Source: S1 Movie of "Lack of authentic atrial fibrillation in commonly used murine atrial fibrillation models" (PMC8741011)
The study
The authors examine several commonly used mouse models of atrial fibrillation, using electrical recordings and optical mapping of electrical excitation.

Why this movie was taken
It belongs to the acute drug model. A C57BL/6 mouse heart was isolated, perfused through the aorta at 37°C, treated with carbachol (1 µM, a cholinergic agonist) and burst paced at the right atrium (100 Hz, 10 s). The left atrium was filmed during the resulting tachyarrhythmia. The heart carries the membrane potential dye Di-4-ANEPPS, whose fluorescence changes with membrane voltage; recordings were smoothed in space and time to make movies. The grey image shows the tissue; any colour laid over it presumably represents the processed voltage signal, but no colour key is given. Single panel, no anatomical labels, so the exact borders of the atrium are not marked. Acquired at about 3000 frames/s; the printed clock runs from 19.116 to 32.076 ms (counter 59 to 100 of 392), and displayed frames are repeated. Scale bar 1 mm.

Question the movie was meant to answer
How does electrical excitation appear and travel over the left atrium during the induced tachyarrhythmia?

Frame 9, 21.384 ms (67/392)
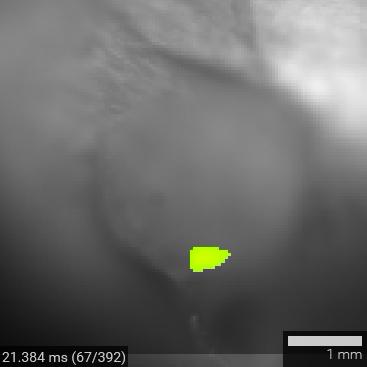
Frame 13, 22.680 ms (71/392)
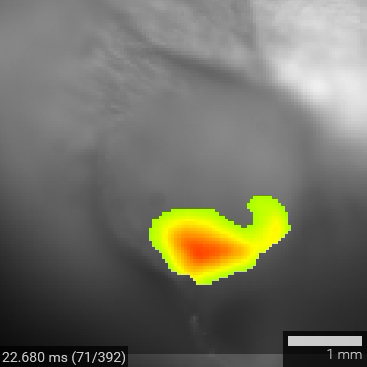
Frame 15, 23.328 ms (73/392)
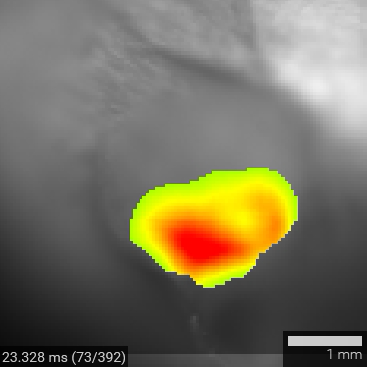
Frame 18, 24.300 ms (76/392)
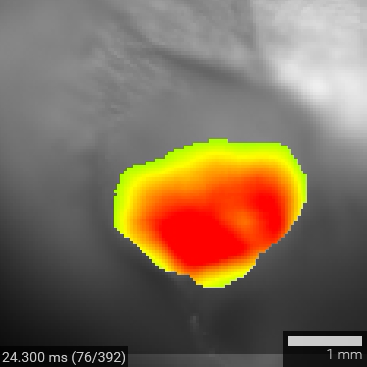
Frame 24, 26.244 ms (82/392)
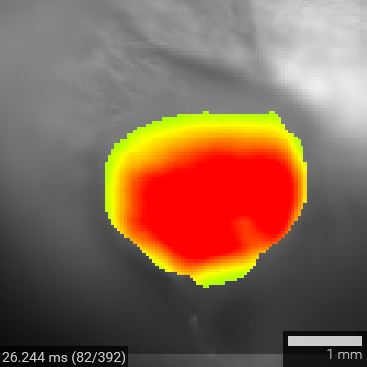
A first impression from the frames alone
The arm behaves like a second entry site rather than an extension of the first patch. The arm gains about 0.55 mm of margin between 22.032 and 22.356 ms, an apparent 1.7 mm/ms, whereas the main front moves at about 0.4-0.6 mm/ms. By 23.328 ms the arm has its own signal maximum, separated from the first patch by a weaker trough, and the two maxima strengthen separately before fusing. A wave spreading from one site need not produce a second maximum with a trough behind it. My summary also recorded the arm in all three waves, with a detached speck ahead of its tip in the third. Two breakthroughs about 1 ms apart, fed by one underlying muscle bundle or by one wave arriving obliquely at the margin, would explain this. If so, the apparent merging of limbs is fusion of two inputs. Regional dye or signal amplitude, smoothing and thresholding could imitate it.

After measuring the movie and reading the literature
A second starting point is not shown
In a filmed mouse left atrium a side arm lights up as if excitation entered twice; a single broad wave crossing tissue of uneven signal would give most of the same picture, but a small head start of the arm cannot be ruled out.

The test that would settle this, upstroke timing on unfiltered recordings, could not be run: the movie is smoothed, cut off below about a third of its colour range and clipped at the top. What follows concerns one heart and three waves.

The first reader's observation is right. The coloured outline jumps about 0.5 mm along the lower right margin in 3 of 3 waves, an apparent 1.5-1.7 mm/ms, and a second maximum forms there beyond a weaker trough. It forms at once in wave 1, but in wave 2 only 1.9 ms after the arm is drawn; the detached speck occurs in 1 of 3.

The step to a second entry site is not established. The colours show signal size, and the trough is a fixed place of weak signal. A simulated single broad front, given each wave's own rise rates, produces similar jumps in waves 1 and 3 and early second maxima, and for wave 3 even the small second minimum in the fixed-level map. Each pixel's rise, extrapolated to its foot, comes steadily later from patch to arm tip in waves 1 and 3, without a second minimum at the arm. The authors' Fig 1G plots one earliest area at the bottom edge.

Several measurements go the other way. Wave 1 keeps an arm minimum of 0.2-0.3 frame in three kinds of map, and none of six simulated single sources gave it. Wave 3 has 0.3 frame in two maps. Wave 2 has a 0.2-frame foot minimum at the arm's base, and almost flat foot times over the first millimetre. A simulated head start of 0.6 ms gives minima, jump and second maximum much like wave 1. A narrower foot fit also shows arm-side minima in waves 1 and 3, though it is unstable.

A lead of about 1 ms is disfavoured: it should give fixed-level minima of 0.8-1.6 frames, and no wave exceeds 0.3. A lead of 0.6 ms or less is not excluded, because with filtering and noise the foot test misses it in 1 of 2 simulations. If the tissue conducts faster, two sites 1 ms apart would fall within that blind range.

S2, another heart, lacks the arm and shows a different island. Breakthrough by pectinate muscle is known from models. My judgement, inferred: one broad front with uneven signal, about 60%; a small real head start, about 30%.

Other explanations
1. One wave with a small real head start at the margin (up to about 0.6 ms before a single wave at 0.55 mm/ms would arrive), by a fast bundle, deeper muscle or second breakthrough: about 30%. For: wave 1 resembles the simulated 0.6 ms lead (jump 1.5-1.89 against 1.68; second maximum after 4 frames against 3; minima 0.2-0.5 frame against 0.2-0.3). Against: wave 2 does not (no minimum in three maps, second maximum after 8 frames); wave 3 is reproduced without a lead. Foot test cannot decide: with filtering and noise it found a 0.6 ms lead in 1 of 2 simulations, and missed 0.3 ms in 2 of 2.
2. A strong second entry, arm about 1 ms ahead of that arrival: about 8%. For: second maximum, jump, speck. Against: simulation at 1.0 ms gives foot minima of 0.4-0.7 and fixed-level minima of 0.8-1.6 frames; real fixed-level maps show at most 0.3 in 3 of 3 waves. Caution: the first reader's 'about 1 ms apart' is a delay after the patch; if tissue conducts at about 0.8 mm/ms, a wave arrives after about 1.4 ms and such a second site would have only a 0.4 ms lead, which these data cannot see (arithmetic mine).
3. Noise or frame error: about 2%. Against: arm in 3 of 3 waves.

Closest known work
Nearest opened: PMC8741011 (source, opened): Fig 1G plots one entry for this preparation; it does not discuss the arm.
PMC7047215 (opened, passages): human atrial model with pectinate muscles; breakthrough is a wave in the layer not related to other waves there. Same mechanism as the rival; different species, fibrillation; the S1 arm is joined to the patch from its first frame in waves 1 and 2.
PMC9901579 (opened, passages): sheep ventricle at high rates; activation time from the upstroke derivative, minima as sites of origin. Same logic; unlike here, on full signals.
PMC6362081 (opened, passages): mouse left atria, Di-4-ANEPPS, activation maps from upstrokes; no such arm in the passages read.
PMC10847904 (opened, passages): uneven dye loading and illumination as artefacts.
PMC6798176, PMC4400155: search results only.
Left as new: nothing established; only an untested small lead in one heart.

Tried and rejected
My first reading ('artefact, about 80%; the foot test finds leads of 0.6 ms or more') was too strong: that held only for simulations without temporal filter or noise, and failed in 1 of 2 once these were added. I had also called the extra minima of 0.2-0.3 frame trivial; a simulated 0.6 ms lead gives minima of the same size. My statement that a uniform single source gives no second maximum was wrong: one appears late, after 12-13 frames. Rim foot fits gave many spurious minima and were left out. Single source with wave-2 peak map gave jumps of 1.33-1.39 and no arm minima in the 0.4, 0.5 and 60% maps, short of waves 1 and 3; rise rates of each wave did better. Frame repeat or splice: rejected. S2 left island: seen, not timed.

